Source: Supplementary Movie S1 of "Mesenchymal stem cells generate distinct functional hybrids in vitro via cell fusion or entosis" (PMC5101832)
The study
The authors co-culture mouse mesenchymal stem cells (MSCs) with mouse embryonic stem cells (ESCs), sort cells positive for both cell types' fluorescent labels, and use imaging to ask how the two cell types interact and what becomes of the double-positive cells.

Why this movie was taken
It is part of the basic description of double-positive cells. MSCs express histone H2B-eGFP (green) and ESCs express H2B-mRFP (red), so each label initially marks the nuclei of one parent cell type. The cells were mixed in suspension for 45 min, co-cultured for about 6 h, sorted by FACS for green plus red, plated on gelatin and filmed live at 37 °C and 5% CO2; no drug is mentioned. Four panels, apparently from left to right: DIC with both fluorescence channels, green and red merged, green alone, red alone. Images were taken every 5 min; the printed clock (hours:minutes) runs from 00:00 to 04:20. Successive movie frames may repeat the same time point. No scale is given.

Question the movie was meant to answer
In a cell carrying both labels, how are the two nuclei and the two histone labels arranged, and does this change over time?

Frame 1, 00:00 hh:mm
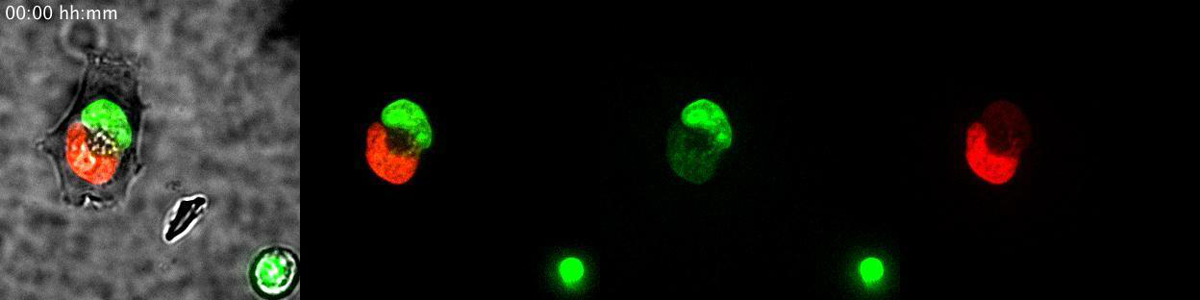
This appears to be a hybrid of two mouse cells: one spread cell body holding an MSC-derived nucleus, marked by H2B-eGFP, and an ESC-derived nucleus, marked by H2B-mRFP. H2B is a core histone that is made in the cytoplasm, imported into nuclei and built into nucleosomes, where it turns over slowly. If two cells fuse, their nuclei share one cytoplasm, so newly made or unbound tagged histone can enter either nucleus. The movie asks whether the nuclei stay separate and how far their labels mix.

At the start, the cell is attached, with angular, drawn-out edges, and both nuclei are in interphase, with smooth outlines and no condensed chromosomes. They lie pressed together, curving around a granular central zone that probably contains organelles and perhaps the centrosomes. Each keeps its own dominant label, so the chromatin has not merged. Yet the ESC nucleus carries weak H2B-eGFP and the MSC nucleus fainter H2B-mRFP, which suggests exchange through shared cytoplasm had already begun during co-culture. The rounded, very bright H2B-eGFP cell nearby gives no visible mRFP signal, arguing against eGFP bleed-through there; bleed-through the other way remains untested. Engulfment without fusion would explain two nuclei, but less easily the reciprocal labelling.

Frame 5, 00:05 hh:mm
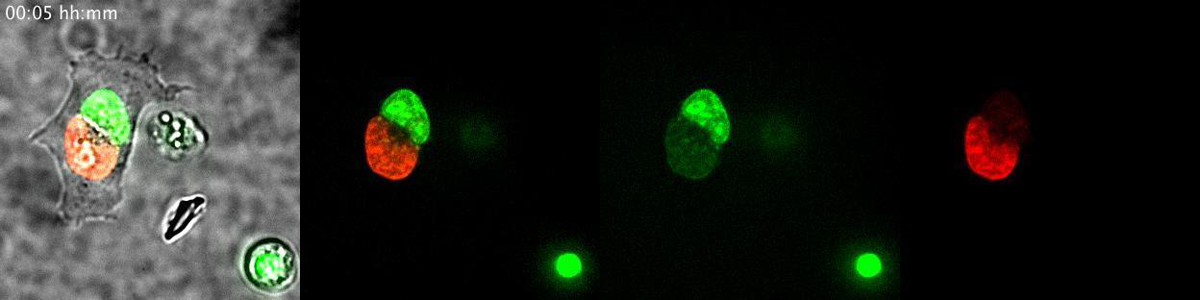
The two nuclei are settling against each other inside a motile cell, without merging. The granular zone between them shrinks to a thin seam, and both nuclei lose their curved, indented faces and become fuller ovals, meeting along a nearly straight boundary. Probably the organelles packed there had been denting the nuclei, which relaxed as that material dispersed or moved out of the focal plane. Each nucleus keeps its dominant histone, and the weak reciprocal label is not clearly stronger, so the chromatin remains separate. This much reshaping would hardly need five minutes, but the cell's appearance changes under a repeated clock reading, so the true elapsed time is uncertain.

The cell also spreads a broad, ruffled lamella from the end nearer the MSC nucleus, probably by actin-driven protrusion. A rounded, vacuolated cell with only faint signal in the eGFP channel touches that end, then moves along the flank. No visible nuclear label passes between them, so contact here has not become fusion.

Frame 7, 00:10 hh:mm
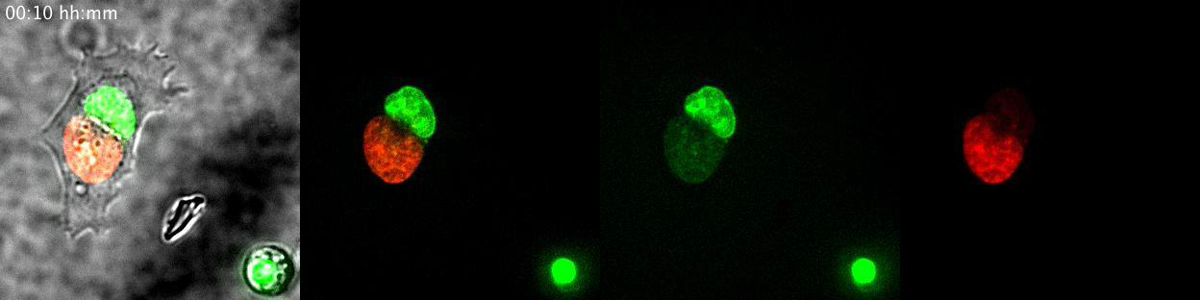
The two nuclei stay pressed together as separate bodies while the cell around them keeps moving. The ESC nucleus briefly narrows as the cell body slims and its trailing end stretches, then broadens again as the cell widens. This suggests passing mechanical strain from the cytoskeleton, not lasting remodelling. In other work, ESC nuclei are known to be soft and low in lamin A/C, which could make this one easy to deform. The MSC nucleus remains curved over its partner, with patchy, bright H2B-eGFP chromatin, and neither nucleus shows mitotic condensation.

The dominant labels still stop at the nuclear boundary, and the weak reciprocal signals show no clear gain, as expected if most tagged H2B is held in nucleosomes.

The vacuolated neighbour is gone from the flank, with no visible addition of nuclear material to the hybrid. It probably detached and drifted away, which strengthens the view that this contact did not lead to fusion. The lamella beside the MSC nucleus now ends in spiky projections, probably retraction fibres or filopodia.

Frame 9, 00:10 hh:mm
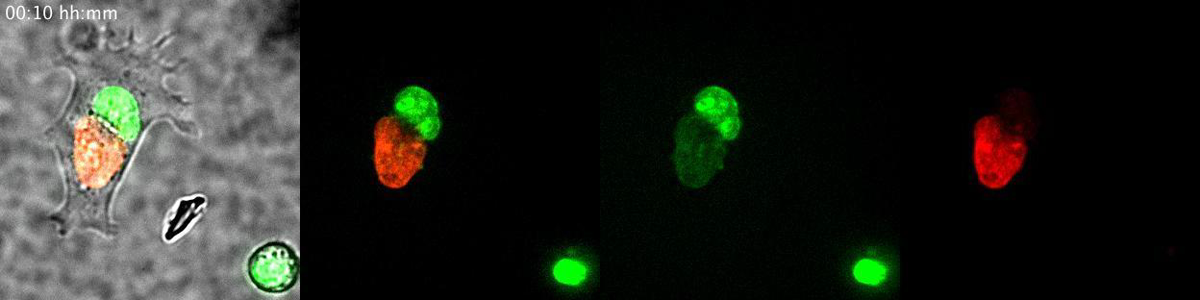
The cell is pulling itself slimmer, and both nuclei deform with it while staying separate. Its flanks draw inward into smooth concave edges, as expected when actomyosin tension acts between adhesion sites, and a blunt new protrusion extends sideways near the MSC nucleus. The ESC nucleus lengthens, tapers and becomes less regular in outline, again fitting a soft nucleus strained by the cytoskeleton. The MSC nucleus, less compliant in the earlier intervals, now folds too: an indentation sets off a small lobe beside the ESC nucleus. This is probably a bent or lobulated interphase nucleus, since its H2B-eGFP pattern shows no mitotic chromosomes.

A tiny H2B-eGFP-positive speck appears just outside the ESC nucleus, then lies against its edge. It could be a micronucleus, a nuclear bleb or a chromatin fragment, but its origin was not seen.

The weak reciprocal labels show no clear gain, so nuclear shape is changing here without visible further histone mixing.

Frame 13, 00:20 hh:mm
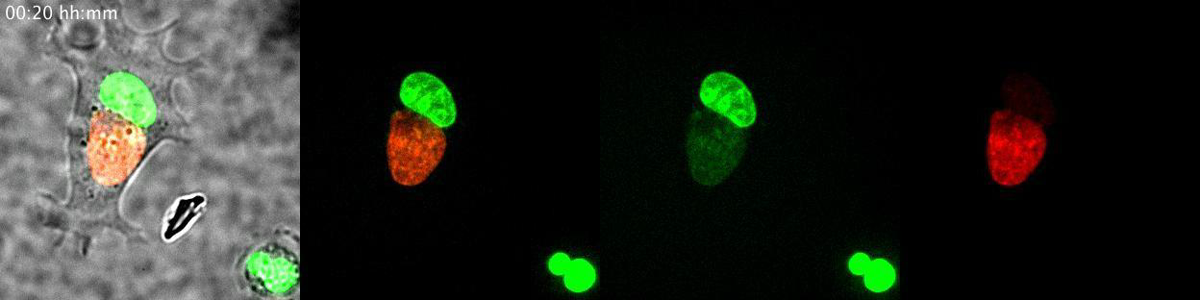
Both nuclei flatten as their cell spreads, and the MSC nucleus unfolds with them. From 00:10 to 00:20 the projected area of the MSC nucleus grows by roughly a third and that of the ESC nucleus by about a seventh, probably because the spreading cell presses them against the substrate; in cultured mouse MSCs, nuclear area rises with cell area in this way (PMC4177564). The MSC nucleus's indentation shallows into a bean shape, then a smooth oval lying obliquely across the end of the ESC nucleus, so the lobe was a reversible bend in an intact interphase nucleus. H2B-eGFP now outlines a thin chromatin rim and bright internal clumps, probably heterochromatin, although sharper focus could contribute. Each nucleus keeps its dominant histone, and the reciprocal labels show no gain.

The speck stays beside the ESC nucleus for much of the interval but is no longer evident at 00:20. It may have left the focal plane or rejoined the nucleus; neither was seen.

The neighbouring H2B-eGFP cell stops being a smooth sphere: short irregular projections and granules ring it, and its bright mass resolves into two smooth, unequal round bodies. A suspended cell beginning to attach would look like this, with a lobed nucleus or two nuclei settling into view. Early apoptosis with a fragmenting nucleus is the alternative; no metaphase plate was seen.

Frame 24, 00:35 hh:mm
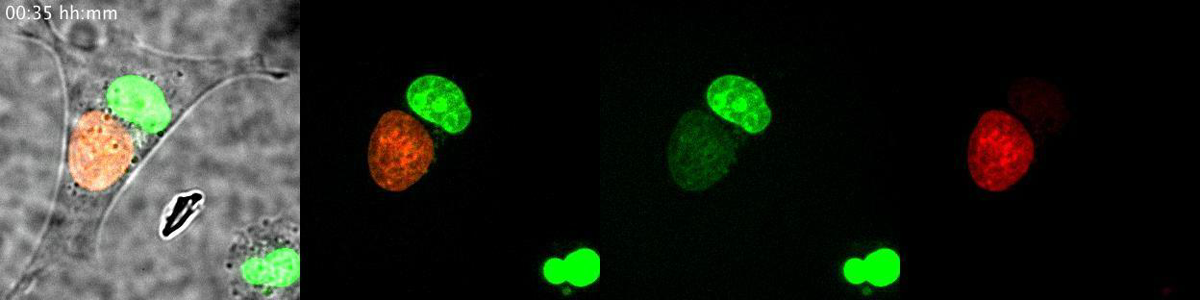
The two nuclei flatten further and ease apart as their shared cell stretches into a taut, multipolar shape. One arm beside the MSC nucleus lengthens sideways while the opposite end draws into a long tail, and the edges between them become smooth, concave arcs, as expected of actomyosin tension between distant adhesions. Both nuclei gain about another fifth to a quarter in projected area, so by 00:35 each covers roughly 1.7 to 1.8 times its area at the start: cell spreading is probably compressing both. The broad nuclear contact persists until about 00:30, then narrows to a slim gap by 00:35, with granular cytoplasm filling its open side. The ESC nucleus loses its flattened face and rounds into an oval, while the MSC nucleus keeps a shallow waist and a small end lobe. Their contact was therefore probably mechanical packing, not the start of nuclear fusion.

Each dominant histone stays in its own nucleus, and the reciprocal labels show no gain. Faint eGFP-channel puncta along the ESC nucleus and in the gap may be vesicles or autofluorescent lysosomes; the earlier speck could have been one of these, not a micronucleus.

The neighbour spreads a ragged, granular fringe around its two bright bodies, and a third, tiny H2B-eGFP body appears beside them. The widening fringe fits continued attachment; the tiny body may be a micronucleus or fragment, so cell injury is not excluded.

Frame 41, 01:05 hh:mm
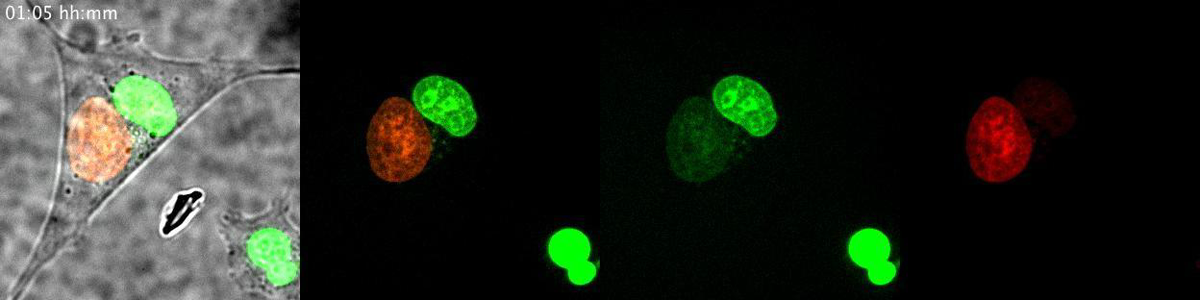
The hybrid has settled into a taut, well-spread triangle, with its two nuclei again packed side by side. The flank nearest the granular cytoplasm straightens and the arm beside the MSC nucleus stays extended, consistent with sustained actomyosin tension between adhesions; both nuclei have almost stopped flattening. The gap of 00:35 does not widen: the nuclei touch along one side, so that separation was slight and temporary. The MSC nucleus rocks, while the ESC nucleus remains a smooth, upright oval.

Both keep interphase chromatin texture and their dominant histone, but H2B-mRFP in the MSC nucleus has begun to climb, from about 15% to about 24% of the level in the ESC nucleus. Its own mRFP brightens while its H2B-eGFP dims slightly, so sharper focus is an unlikely cause; slow import of ESC-derived histone through the shared cytoplasm is more likely. H2B-eGFP in the ESC nucleus shows no matching rise.

The eGFP-channel puncta persist in the granular notch between the nuclei, favouring vesicles or lysosomes over a micronucleus.

The neighbour's two bright bodies swing around each other without fragmenting, while its ragged rim flattens into an angular, attached edge. This favours a spreading, living cell with a lobed nucleus or two nuclei.

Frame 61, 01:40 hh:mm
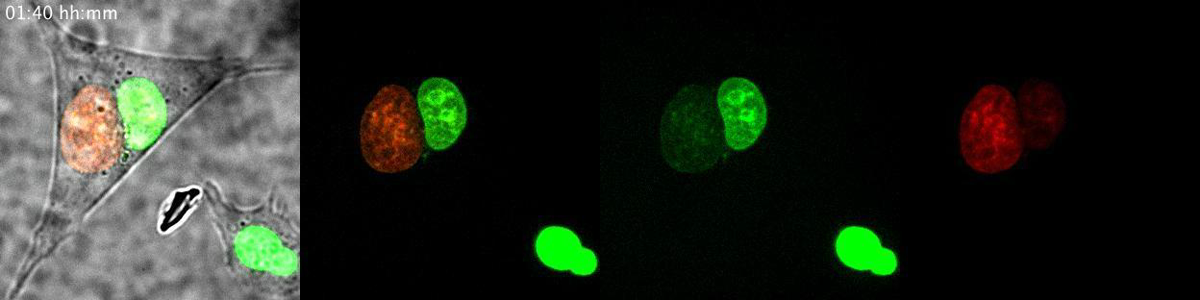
The MSC nucleus swings gradually, by about 45 degrees, from lying obliquely over the end of the ESC nucleus to standing alongside it, while the cell keeps its taut triangular shape. Cytoskeletal forces inside the cell therefore probably turn it, perhaps dynein pulling along microtubules or actin flow. It indents by 01:10, then slides into the granular notch, whose vesicles end up squeezed into the seam and its lower end. By 01:40 the MSC nucleus curves around the ESC nucleus, which stays convex, so my earlier suggestion that the ESC nucleus is the more deformable one does not hold here.

Closer contact brings no merging: both keep interphase texture and a sharp boundary between dominant labels. Yet histone is moving between them. H2B-mRFP in the MSC nucleus rises by about a third, from 24% to 38% of the ESC level, although the nucleus keeps the same projected area and its H2B-eGFP dims. Rotation, flattening or focus would be expected to change both labels together, so net import of ESC-derived histone is the best explanation. H2B-eGFP in the ESC nucleus does not rise.

The neighbour extends an arm toward the hybrid, and its two bright bodies now form one waisted mass, as expected of a living cell with a lobed nucleus or two touching nuclei.

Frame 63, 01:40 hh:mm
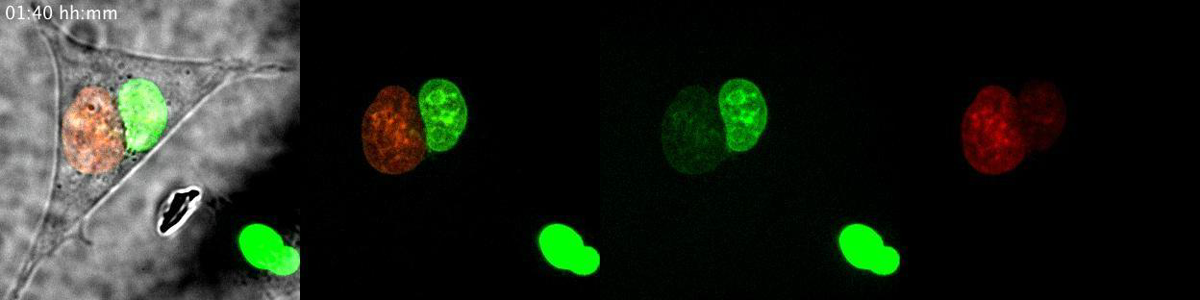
The two nuclei are fitting more closely together without merging. The ESC nucleus now bulges slightly into a shallow waist in the MSC nucleus, setting off the MSC nucleus's rounded lower end, while small granules, probably vesicles, line the seam between them. This looks like two intact nuclei moulding to each other under confinement in a taut cell: the triangular outline and straight flank barely change. H2B-eGFP still marks bright clumps and rings in the MSC nucleus, probably heterochromatin, some of it around nucleoli, so it remains in interphase. Each dominant histone still stops at the boundary. The slow rise of H2B-mRFP in the MSC nucleus cannot be followed over so short a step, and neither reciprocal label visibly changes.

The neighbour keeps its attached arm and waisted H2B-eGFP mass until a dark transmitted-light shadow hides its cytoplasm. Because the nuclear signal persists unchanged, the shadow is not evidence of death. The clock reading repeats, so these small changes cannot be given a rate.

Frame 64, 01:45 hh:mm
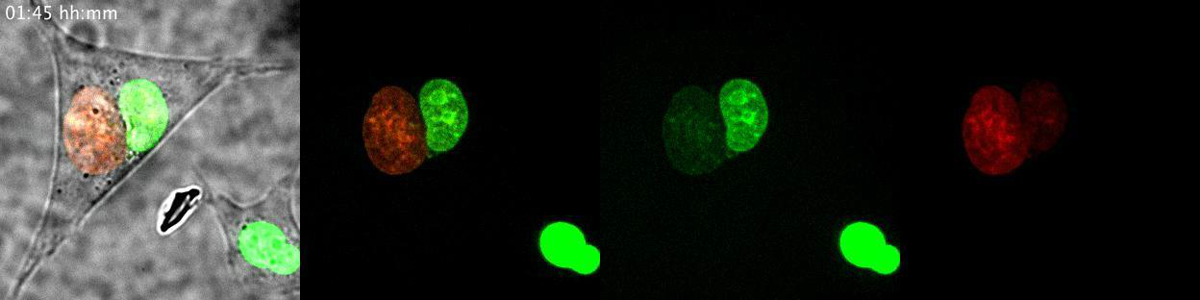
The paired nuclei hold their arrangement: the MSC nucleus still curves around the convex flank of the ESC nucleus, inside a taut triangular cell whose edges barely move. The ESC nucleus looks slightly smoother in outline, too small a change to separate from a shift in focus. Both keep interphase chromatin texture and their dominant histone. No mixing can be detected across one step, which is expected for slow import into two intact nuclei and does not mean that the H2B-mRFP rise has stopped.

As the shadow clears, the neighbour proves to be a flattened, attached cell, with concave edges between drawn-out arms and granular cytoplasm around its nucleus. Its H2B-eGFP mass remains waisted and smooth, and contains several round spots in transmitted light, probably nucleoli. These features argue strongly for a living interphase cell with one lobed nucleus or two touching nuclei, and against apoptosis.

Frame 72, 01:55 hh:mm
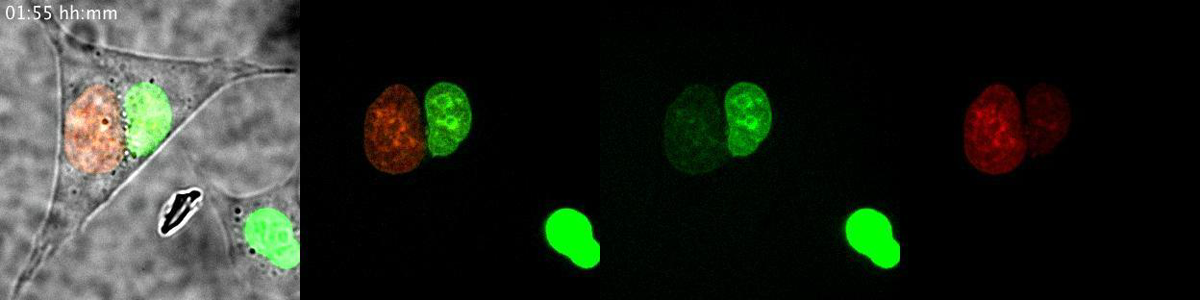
The MSC nucleus is loosening its close fit around the ESC nucleus, though the two remain side by side in the same taut cell. By 01:55 its waist has shallowed and its lower end no longer wraps under its partner. A thin line of cytoplasm, with small dark granules that are probably vesicles, now shows more clearly along the seam. The ESC nucleus remains a smooth oval. The moulding seen since 01:40 therefore relaxes within minutes, as expected for mechanical packing of two intact nuclei. Chromatin texture remains interphase and dominant labels still stop at the boundary. H2B-mRFP in the MSC nucleus edges up to about 44% of the ESC level; the step is small, but it continues the rise seen since 00:35.

The neighbour's waisted H2B-eGFP mass turns by 01:50, its small end swinging beneath the large one, then swings partly back by 01:55. The two parts move together and never separate, favouring one lobed nucleus or a tightly coupled pair; saturated signal hides any boundary between them.

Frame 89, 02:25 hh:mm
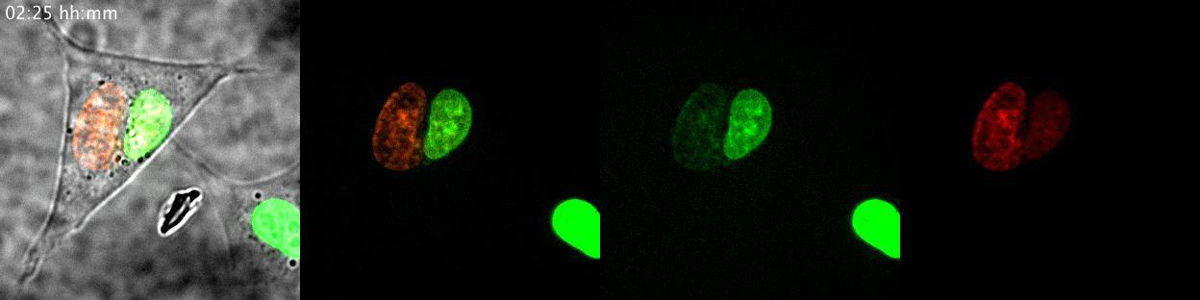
The two nuclei slide and tilt together without merging, so they still behave as separate bodies moved by one cytoskeleton, and both now begin to lose projected area. Around 02:10 to 02:15 the MSC nucleus slips along the ESC nucleus toward the cell's long tail, then moves partly back by 02:25. Meanwhile the ESC nucleus narrows into a slanted oval with a flattened face along the seam. Each nucleus covers about 12 to 16% less area by 02:25, while the cell's sideways arm thins and shortens slightly. The cell has probably started to draw in, relieving the compression that flattened the nuclei. H2B-mRFP in the ESC nucleus becomes patchier with a clearer rim, more likely from focus or tilt than from condensation, since no chromosomes appear.

Dominant labels still stop at the seam, but histone sharing advances: H2B-mRFP in the MSC nucleus brightens by about a quarter, reaching nearly 60% of the ESC level, with no relative gain of H2B-eGFP in the ESC nucleus. The thickening nucleus may account for part of this, but its H2B-eGFP does not brighten with it.

The neighbour's thin arm advances until it appears to meet the hybrid's flank near the MSC nucleus at about 02:10 to 02:20. This is probably exploratory contact: both outlines persist and no nuclear label passes between them. Its waisted nucleus moves partly out of view, so the lobe question stays unresolved.

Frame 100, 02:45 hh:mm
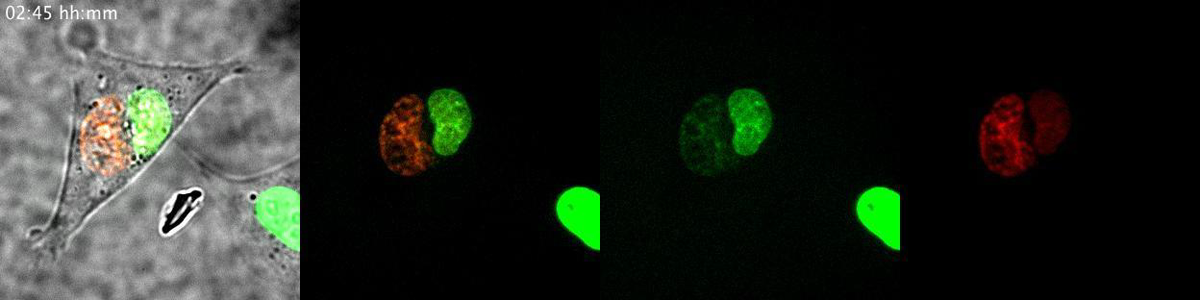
The hybrid is drawing in its extensions, and its two nuclei shrink in outline and shift apart along part of their seam, still without merging. The long tail shortens, most clearly by 02:45, and ends in a small knob, as expected when adhesions release and actomyosin pulls the end inward. Both nuclei lose about another tenth of their projected area, probably becoming rounder and thicker as the cell spreads less. A rounded body beside the opposite arm has lain there, unmoved, since the start, so it is a separate object and not part of this retraction.

The ESC nucleus shortens and gains a shallow hollow facing the MSC nucleus, with dark granules, probably vesicles, in the widened seam. The MSC nucleus stands more upright and shifts away from the tail. H2B-mRFP forms a coarser network around dark spaces, probably nucleoli, without mitotic chromosomes; focus or tilt may contribute. Weak H2B-eGFP follows this network, compatible with incorporation into ESC chromatin. Bleed-through from mRFP cannot be its only source, because since the start mRFP in this nucleus has fallen by more than half and eGFP by less, in step with eGFP in the MSC nucleus. The rise of H2B-mRFP in the MSC nucleus pauses here, at about 60% of the ESC level.

The neighbour's arm stays at the hybrid's flank without visible transfer of nuclear label, so prolonged apparent contact still has not produced fusion.

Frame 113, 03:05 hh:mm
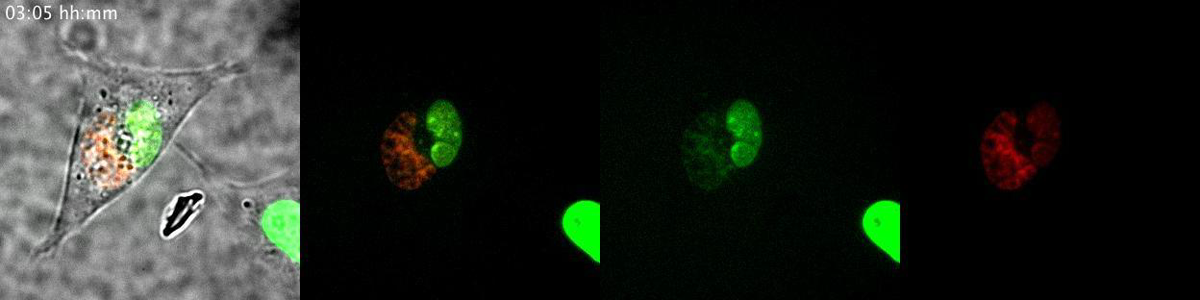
The two nuclei are bending around a shared pocket of cytoplasm instead of merging. From about 02:55 the seam opens into a rounded space holding granules, probably vesicles, and both nuclei hollow toward it, much as at the start. Organelles gathered there, perhaps around the centrosomes, are probably denting both envelopes. The two nuclei also lose another seventh to a sixth of their projected area, bringing them close to their compact size at 00:00. The pocket may therefore open when the cell is less spread and thicker, with its organelles crowded around the nuclei.

The MSC nucleus folds most: by 03:00 a notch sets off a rounded lobe at its tailward end, and by 03:05 a bright H2B-eGFP line marks the crease, probably chromatin lining the folded envelope. The lobe joins the main nucleus along its outer side at 03:00, so this is a fold, not division. The ESC nucleus becomes patchier in H2B-mRFP, without recognisable mitotic chromosomes; focus may contribute. Dominant labels stay separate and neither reciprocal signal rises in this interval.

The tail re-extends and loses its end knob, so the contraction spares it. The neighbour's arm still reaches the flank without visible transfer of nuclear label.

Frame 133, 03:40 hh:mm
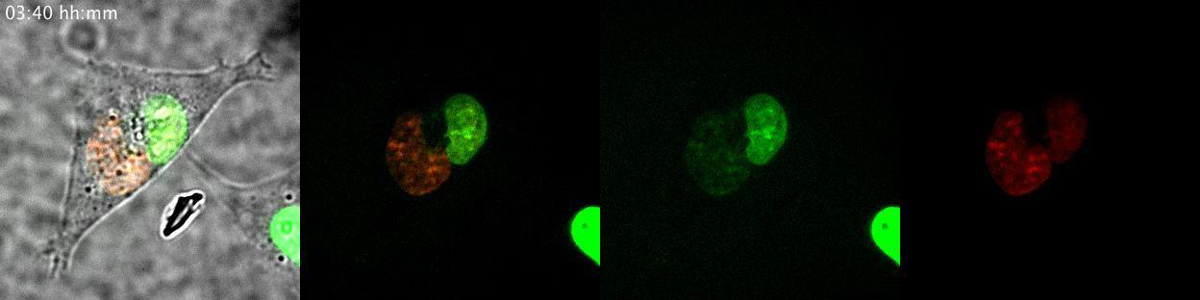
The cell begins to spread again and its nuclei flatten with it, while the cytoplasmic pocket between them persists. Both nuclei regain about a quarter of their projected area between 03:05 and 03:40. The MSC nucleus largely unfolds: the crease fades by 03:15, and by 03:40 the nucleus is an oval with only a small notch facing the granules, shifted toward the sideways arm, so its lobe was another reversible bend. The ESC nucleus now takes most of the indentation: it curves around the pocket, and its tailward end reaches beneath the MSC nucleus, where their contact narrows to a short stretch. The same cluster of organelles probably dents whichever nucleus is pressed against it as the cytoskeleton moves them.

The cell is probing outward too. From 03:20 its sideways arm throws up small knobs and ruffles, then lengthens into a forked tip, while the tail end becomes blunter and frayed. This suggests renewed actin protrusion with adhesion remodelling.

Both nuclei keep interphase texture. H2B-mRFP in the MSC nucleus reaches about 70% of the ESC level, but mainly because the ESC nucleus dims, through bleaching, spreading of its chromatin or loss of histone; H2B-eGFP in the ESC nucleus does not gain. The neighbour's arm remains at the flank without visible transfer of nuclear label.

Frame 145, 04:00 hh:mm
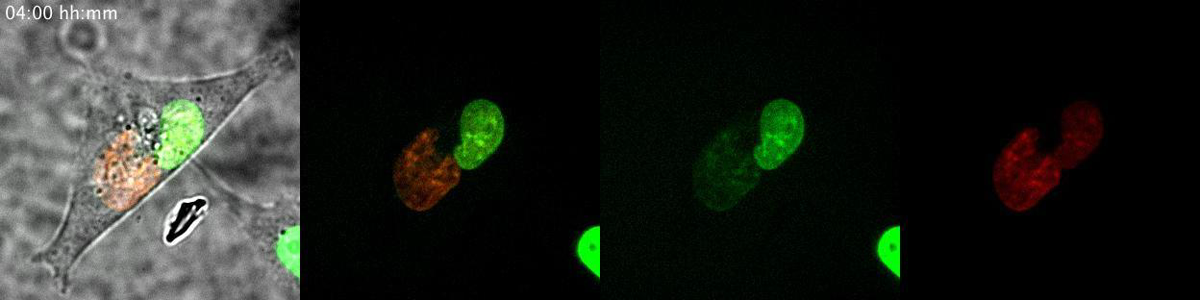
The two nuclei are drawn into line with the cell's long axis, between tail and sideways arm, until they touch only at their ends. Their centres move apart by nearly a fifth while the arm and tail stay extended, probably because cytoskeletal tension along this axis pulls or aligns them. On the flank beside the granular pocket the cell's edge becomes hard to see, but its granular texture continues there, so a thin lamella probably remains and the cell need not have narrowed.

The ESC nucleus shifts along this axis, and the pocket opens toward the faint flank. The MSC nucleus becomes bean-shaped: a waist facing the granules sets off a rounded end against the ESC nucleus, with bright H2B-eGFP chromatin along the indentation.

The narrow contact shows no chromatin bridge or label spillover. Both nuclei remain in interphase. H2B-mRFP in the MSC nucleus holds at about two thirds of the ESC level, without a further gain. The neighbour's nucleus shifts away, with no label transferred.

